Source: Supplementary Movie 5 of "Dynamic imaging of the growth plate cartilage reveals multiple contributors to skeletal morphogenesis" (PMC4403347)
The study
The authors culture isolated metacarpals (a forelimb long-bone cartilage) from chick and quail embryos, film them growing, and track cells in the proliferative zone to ask which cell behaviours contribute to cartilage elongation.

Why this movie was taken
It is part of the test of the role of mitotic cell division. The explant is an embryonic day 8 chick metacarpal, with no drug treatment mentioned for this movie. A retrovirus injected into the forelimb bud at day 3 labels the chondrocytes with cytoplasmic GFP (green); dark areas between cells are taken as extracellular matrix. Red dots are computer-segmented spots placed on the cells followed as dividing cells and on their daughters; they are not a stain. Some dots look orange or dimmer; the paper does not say why. Single panel, two-photon imaging with 1 µm optical sections, one stack per hour; the printed clock runs from 0 to 55 h. The long (proximo-distal) axis is probably vertical, but is not labelled. Scale bar 15 µm.

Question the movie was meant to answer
How are cell divisions oriented relative to the long axis of the cartilage, and how are the daughter cells positioned over time?

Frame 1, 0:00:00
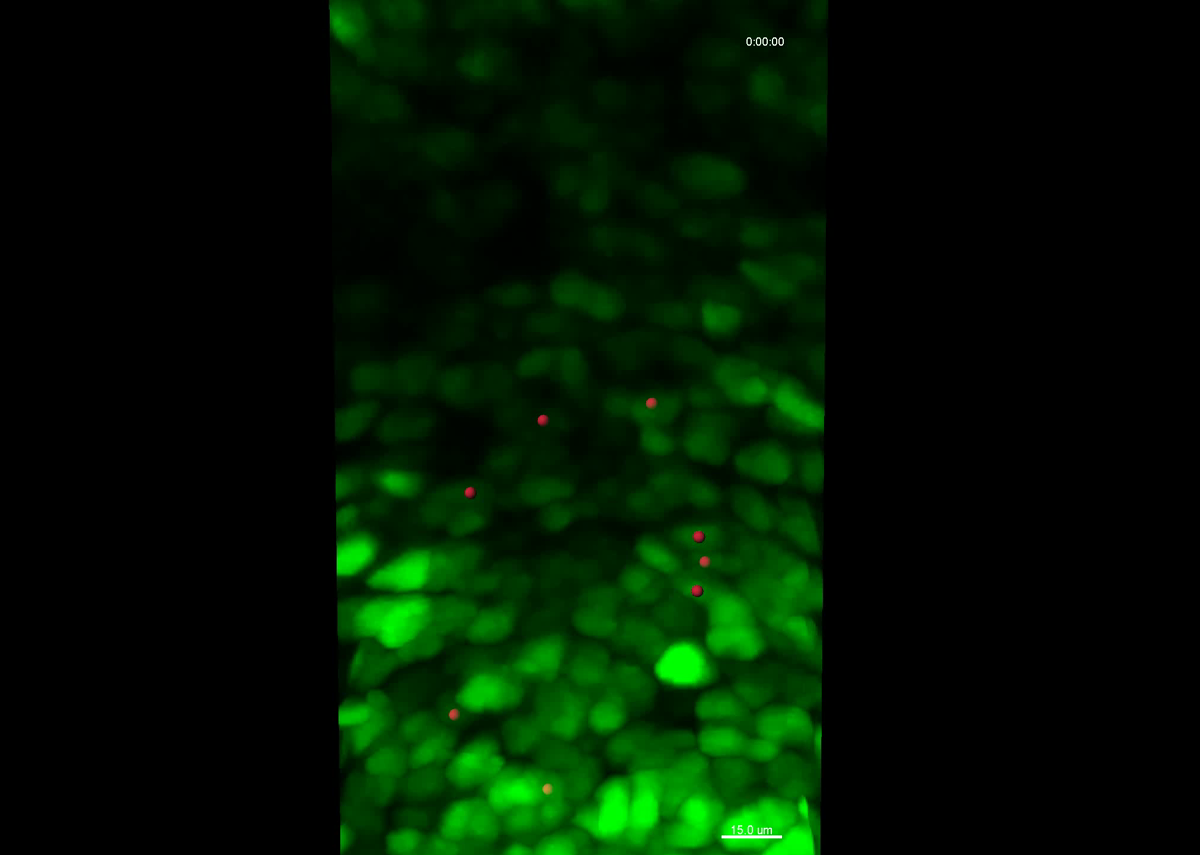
This is growing cartilage in which chondrocytes, the only cell type, sit in a matrix of collagen II and aggrecan that they secrete themselves. In growth plates generally, proliferative chondrocytes flatten across the bone's long axis and divide with daughters initially side by side. The daughters then rearrange into stacks along the axis, so division can feed elongation, alongside matrix deposition and later cell enlargement. Ihh and PTHrP signalling keeps cells cycling, while planar polarity cues help orient them. The experiment asks how divisions are oriented and where the daughters end up.

At the start, the tissue is a crowded, incompletely ordered proliferative population. Many chondrocytes in the middle are ovals roughly 10–15 µm wide, flattened across the probable long axis, whereas those toward the lower end are rounder and more tightly packed. Thin dark seams between them are the matrix; the large dim area above need not be cell-free, since weak GFP expression or depth could also darken it. Uneven GFP probably reflects differing proviral expression, not cell-cycle stage. Eight cells carry tracking spots, and none can be seen dividing. Three marked cells already lie nearly in line along the axis, but one frame cannot show whether they are related.

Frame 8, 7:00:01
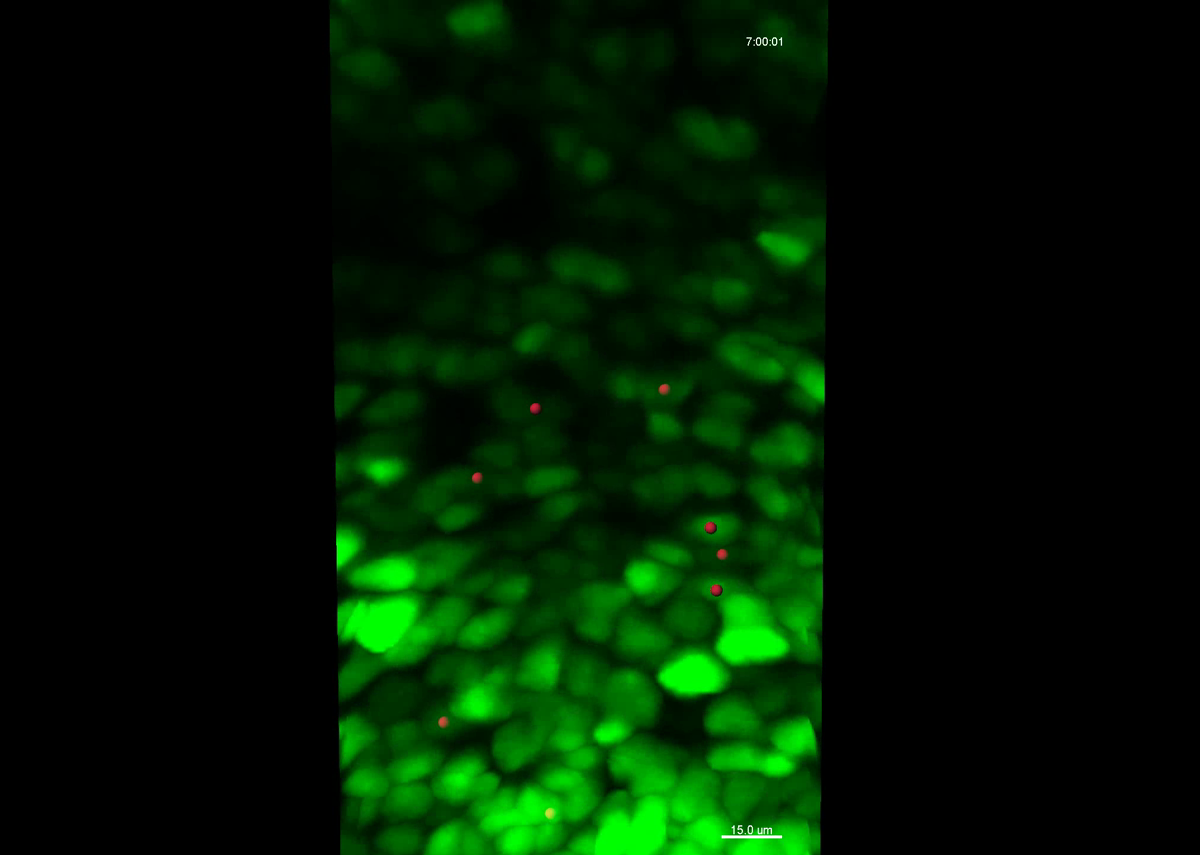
The cartilage is expanding before any tracked cell visibly divides. The same eight spots persist, and their cells move apart steadily: the upper ones shift about 3 µm toward the upper end, while the lowest moves about 6 µm the other way. This spreads the marked cells by about 10% along the probable long axis over seven hours. Because displacement grows smoothly with distance, among untracked cells too, the tissue is stretching internally rather than just drifting.

In the first four hours the tissue also widens by about 1% per hour, almost as fast as it lengthens, and only then does the sideways spread fall well behind. So the early phase is closer to general swelling than to directed elongation. Matrix hydration as the explant settles into culture is a likely cause, because aggrecan draws in water; cell enlargement or untracked divisions could add to it, and a change in the explant's tilt or depth could contribute. The three aligned cells keep their order as their end-to-end spacing rises from about 13 to 16 µm.

A strongly labelled chondrocyte below them widens across the axis, and its neighbour brightens. This fits flattening and GFP accumulation, but a change in depth could look similar.

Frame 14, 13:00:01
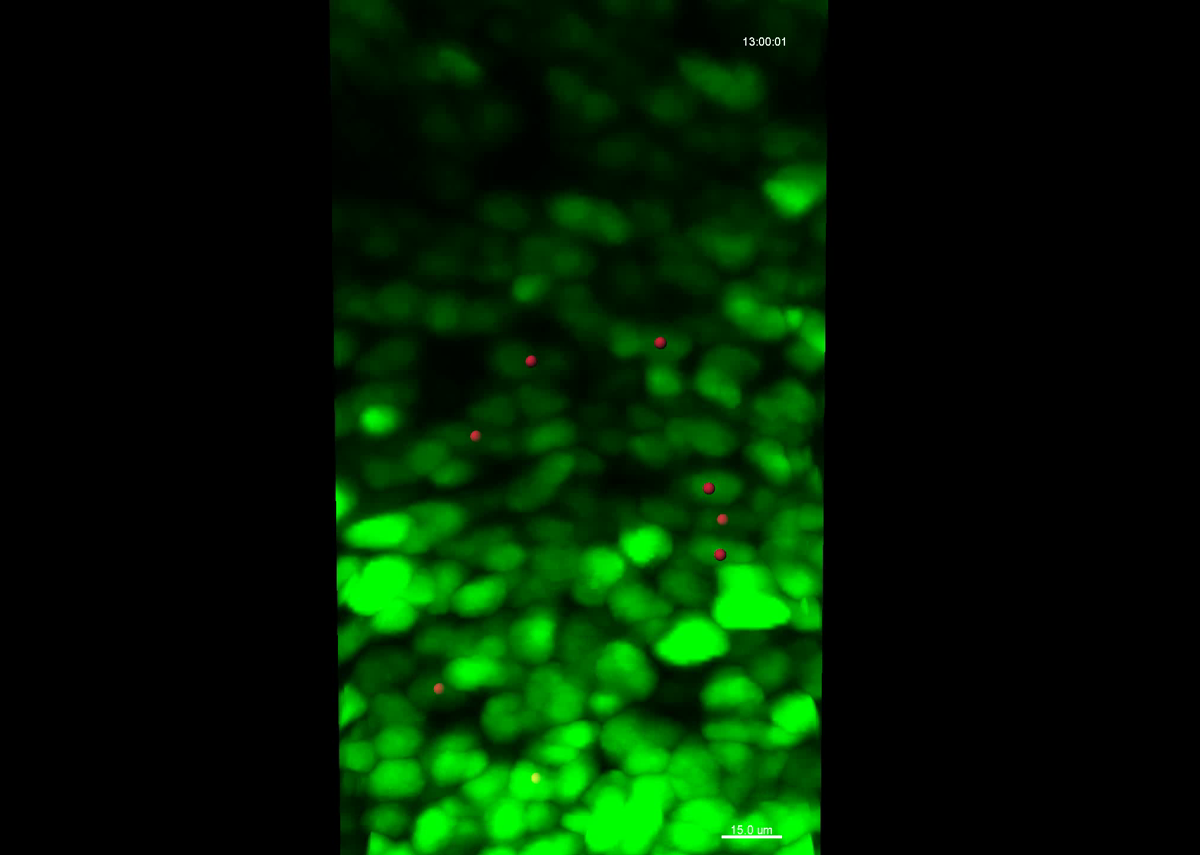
The cartilage keeps elongating, but more slowly: about 0.7% per hour instead of 1.2%, which makes roughly 4% in six hours. Growth is now clearly directional, since the tissue widens by only about 1%. All marked cells travel about 8–12 µm toward the upper end, so much of this motion is shared, either transport by growth elsewhere or explant drift. Only the difference between cells measures local growth. It is graded, and fastest in the crowded, rounder population below, although the two lowest marked cells happen to keep their distance.

Matrix secretion and swelling that are stronger there could explain the gradient, as could local cell enlargement. The three aligned cells keep their order and spread only slightly, to about 17 µm end to end.

No tracked cell is yet marked as divided. However, the spot of the central cell in the middle region sits between a brighter and a dimmer GFP body lying side by side across the axis. This could be an early sister pair or two cells overlapping in depth.

In the rounder zone, a few untracked chondrocytes gradually become more compact and brighter. Changing depth or GFP accumulation is likelier than mitosis, because the change takes hours and no clear daughter pair follows.

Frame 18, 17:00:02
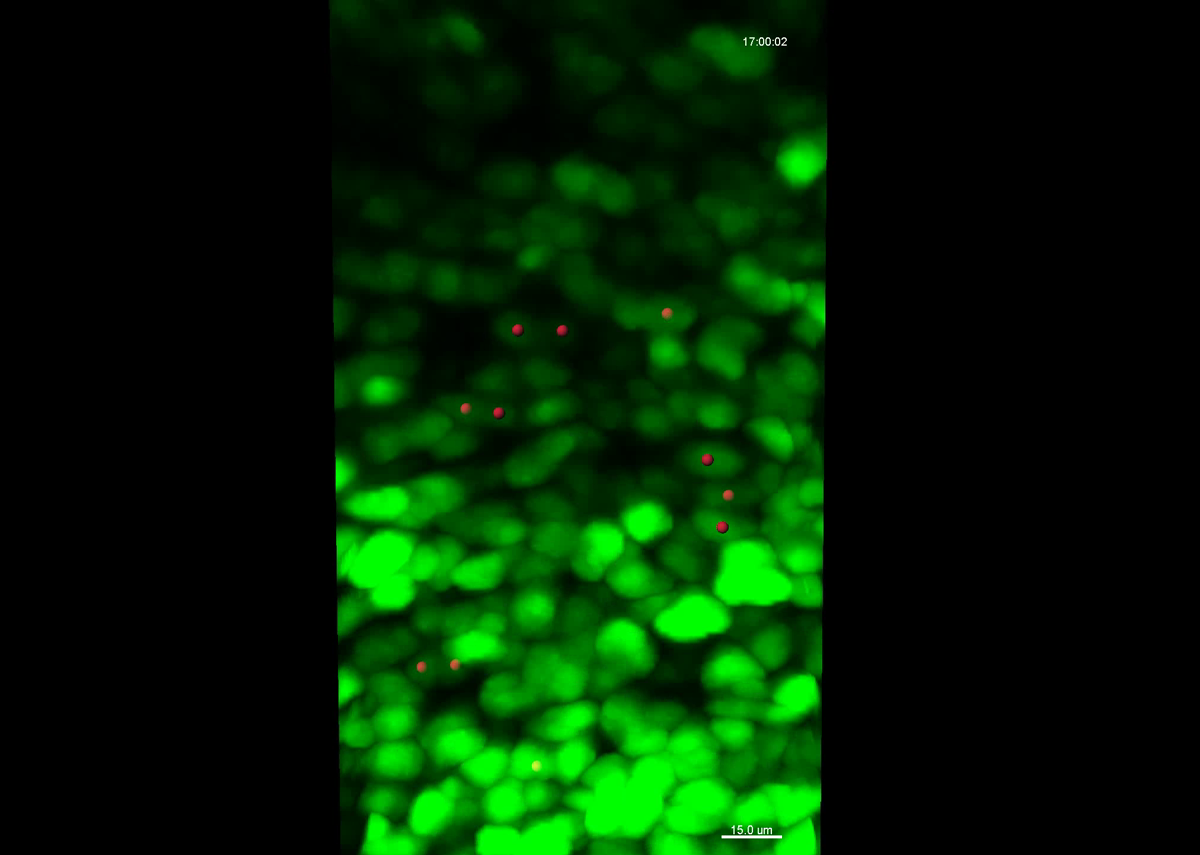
Three tracked chondrocytes are marked as divided in this interval, the first by 15:00 in the lower region and two in the flattened middle region by 16:00, taking eight spots to eleven. All three daughter pairs lie across the probable long axis, within about 10° of perpendicular, so their spindles were probably transverse too. Hourly sampling and dim GFP hide the mitotic figures and cleavage furrows, so the pairing rests on the spots.

The timing is less certain than the orientation. One middle-region pair appears already 11 µm apart, and its daughters fall on the two GFP bodies that have flanked the mother's spot for hours. That cell may therefore have divided well before it was marked, unless those bodies overlapped in depth.

These divisions add cells to the width of the tissue but not yet to its length. By 17:00 the daughters sit about 8, 8 and 11 µm apart, and the changes of 1–2 µm between hours look like scatter in spot placement. No pair has begun stacking along the axis.

The tissue meanwhile lengthens by about 2%, in a graded way that is weakest at the top. The slowing continues, so adding daughters does not speed elongation in these hours.

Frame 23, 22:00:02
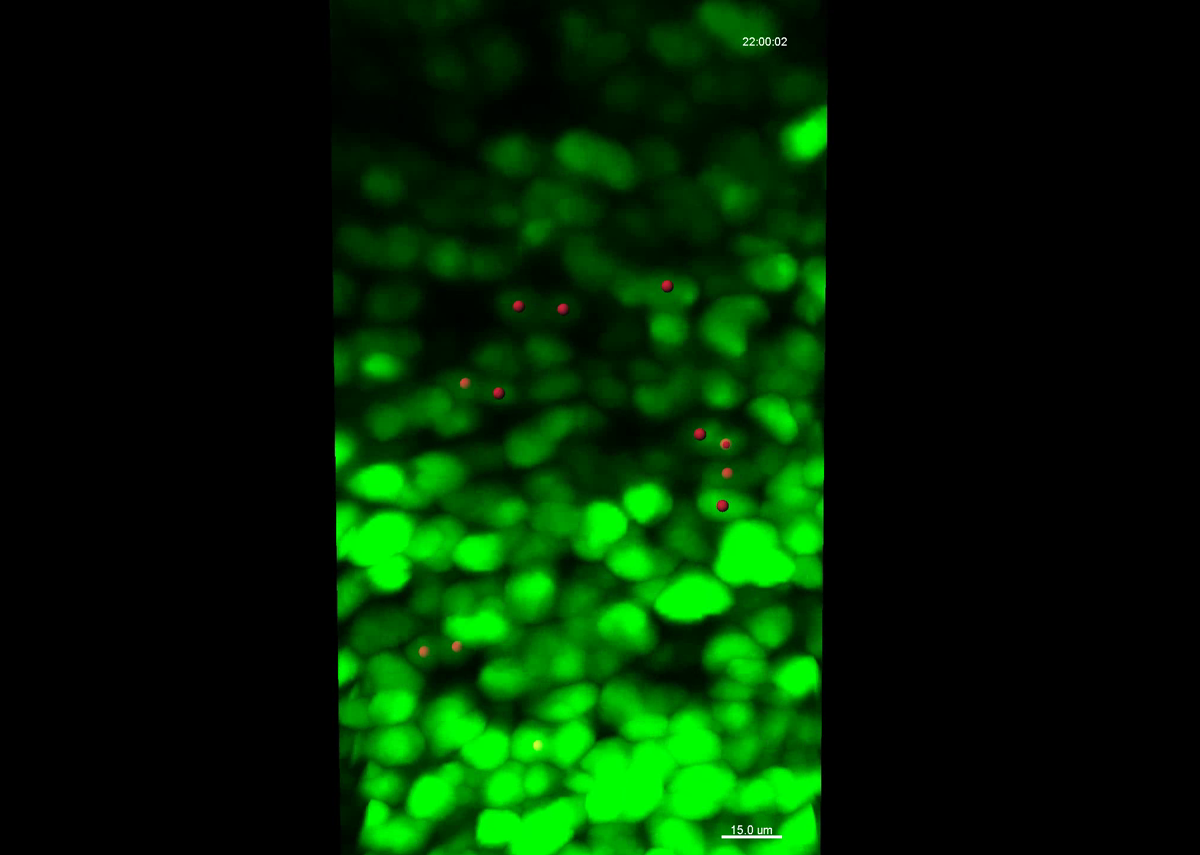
A fourth tracked chondrocyte divides, the uppermost of the three aligned cells, with two daughters tracked by 18:00. Its mother was already a wide, flattened oval, and the daughters lie mainly along that width, tilted about 15–20° from perpendicular to the probable long axis. Cell shape may help orient the spindle, although neither spindle nor cleavage furrow is resolved. They stay about 6–7 µm apart; one lies almost directly above the other two aligned cells from the outset, so this is placement at division, not later stacking.

The three older pairs also remain roughly transverse, ending about 8, 9 and 11 µm apart. The left middle-region pair, level at first, now sits at a tilt of about 10–20° in each frame from 19:00, a small turn that is far from stacking. Probably rearrangement takes longer than these hours, with new matrix still holding sisters close.

Elongation slows to about 1–2% over the whole interval, while a shared upward shift of 4–7 µm reflects transport or drift.

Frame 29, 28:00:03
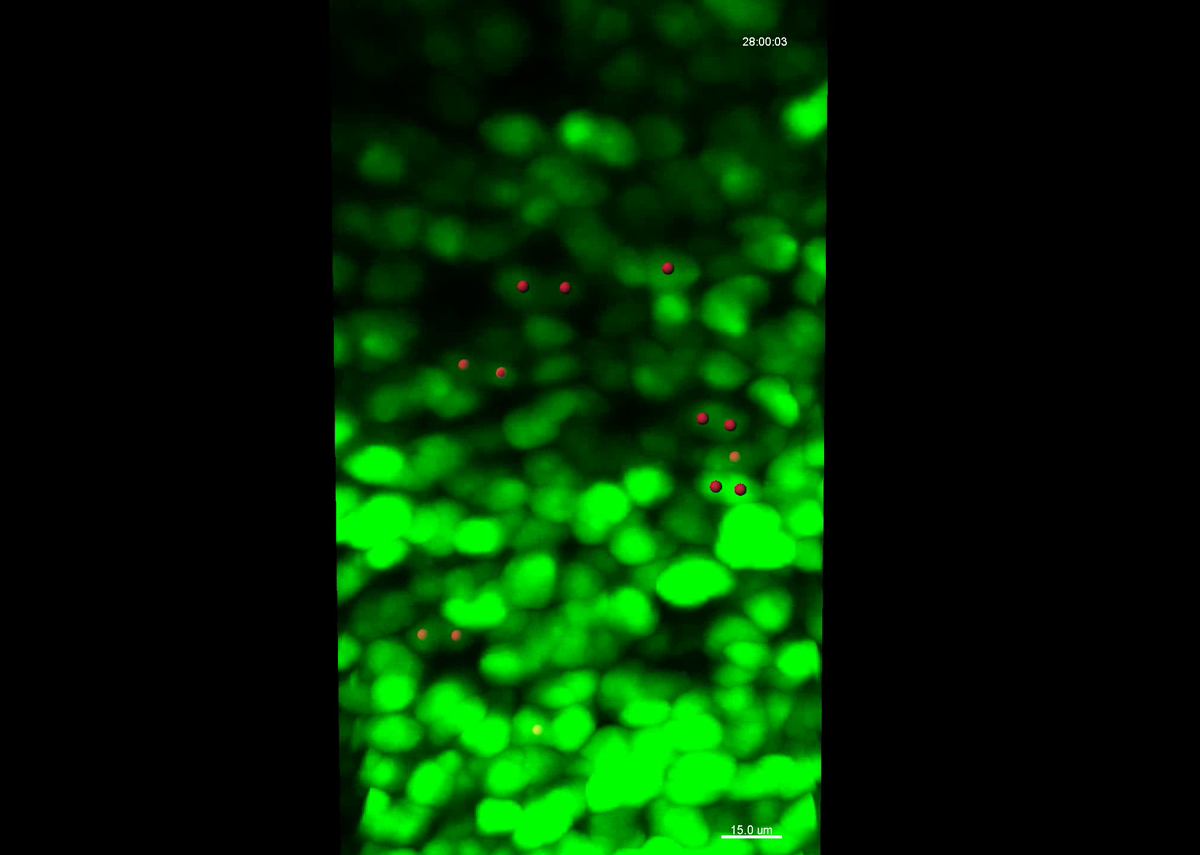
A fifth tracked chondrocyte divides between 24:00 and 25:00: the lowest of the three aligned cells, which was a wide, flattened oval. Its daughters lie side by side along the mother's width, about 6 µm apart and within 10° of perpendicular to the probable long axis. This again fits a spindle guided by cell shape, though planar polarity cues could give the same orientation.

Division has now doubled both ends of this short column, leaving only its middle cell single. The group is becoming wider without becoming longer, since its end-to-end spacing stays near 17 µm. So division alone brings no immediate elongation here.

The older sisters remain roughly transverse 10–13 h after dividing, with only small spacing changes that largely overlap the hour-to-hour scatter. Stacking, if it comes, must be slow, perhaps because shared matrix and neighbours hold sisters in place. The tracked span lengthens by only about 1%, so most of the 4–5 µm upward movement is transport or drift.

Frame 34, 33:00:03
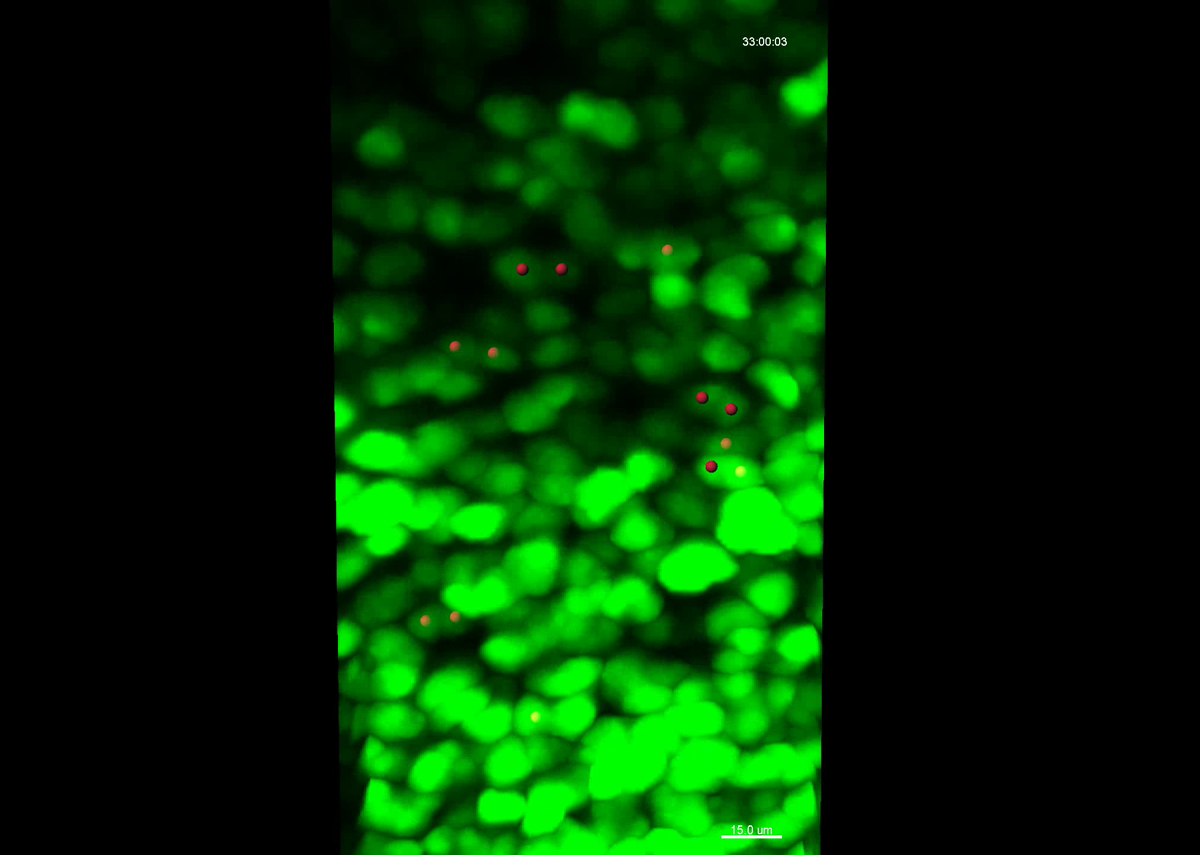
No tracked chondrocyte divides in these five hours: five sister pairs and three single cells persist. What the tissue does instead is hold its daughters where division put them. The oldest pairs are now 17–18 h past division, yet they still lie across the probable long axis, about 7–10 µm apart. The pair at the top of the short column keeps its tilt near 15–20°, with only hourly scatter. Stacking therefore takes longer than this, probably because sisters must slide past neighbours through stiff matrix.

The youngest sisters, at the bottom of that column, end about 7 µm apart rather than 6, mostly in the last two hours. New matrix or spreading could begin to separate them, but this is close to the scatter.

The tracked span lengthens by only about 1%, while all marked cells shift 3–5 µm upward together. Local elongation is nearly stalled, although five divisions have added cells. In the rounder zone, one untracked cell becomes two-lobed, from either division or a depth change.

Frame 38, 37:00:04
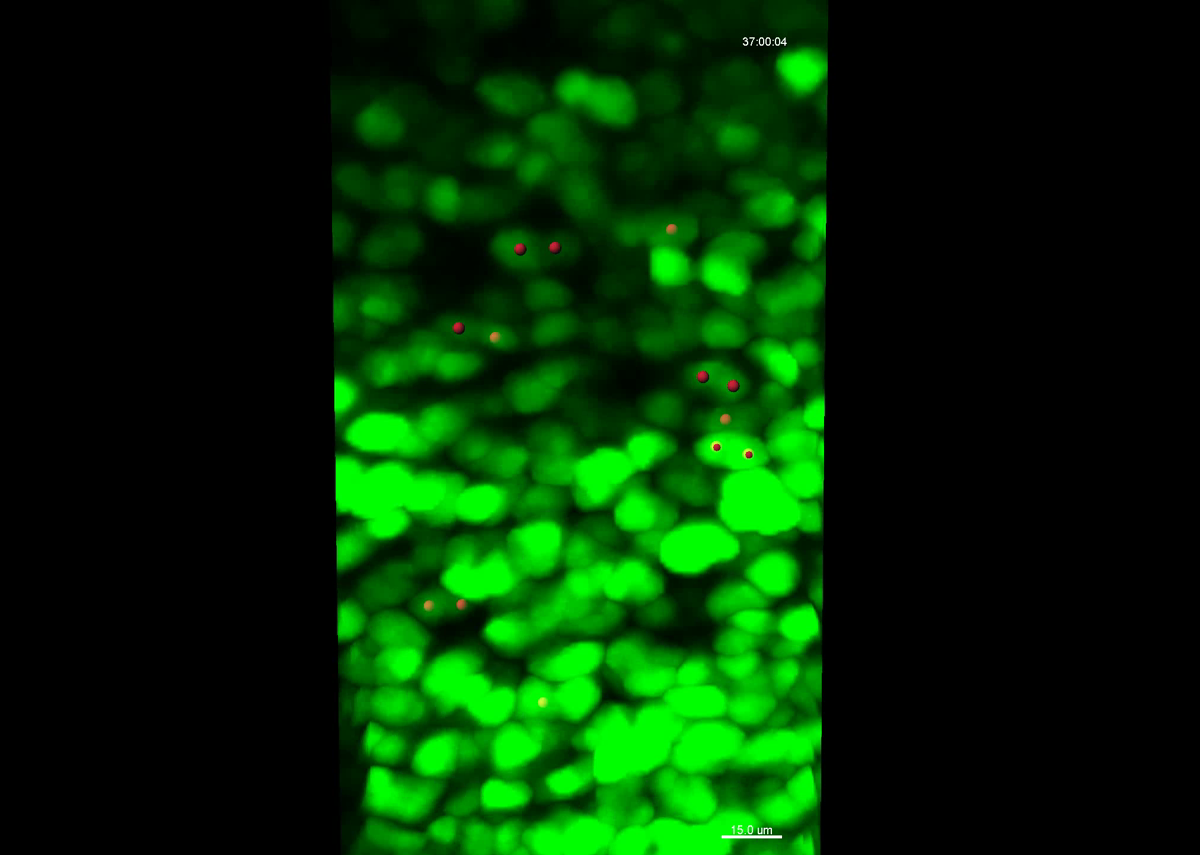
No tracked chondrocyte divides over these four hours: the five sister pairs and three single cells persist, and the tissue keeps its daughters in their transverse arrangement. The oldest pairs are now 21–22 h past division and still lie across the probable long axis. Their spacings, about 8–10 µm, change only within hourly scatter. The tilted pair atop the short column holds at roughly 15–20°, so stacking has still not begun.

The youngest sisters, 12–13 h old, look more like a real change. They reach about 8 µm apart, up from 6 just after division, so the small rise I called close to scatter now seems to be slow separation. It runs across the axis, widening the column. No dark matrix seam is visible between them, so cell growth or spreading is the likelier cause, though blur could hide a thin septum.

Low in the rounder zone, a strongly labelled untracked chondrocyte turns from nearly round into a wide disc lying across the axis, between about 34:00 and 37:00. This fits flattening into a proliferative shape, although a shift in depth could mimic it.

The tissue lengthens by only about 1%. Most of the 3–6 µm upward movement is therefore still shared transport or drift.

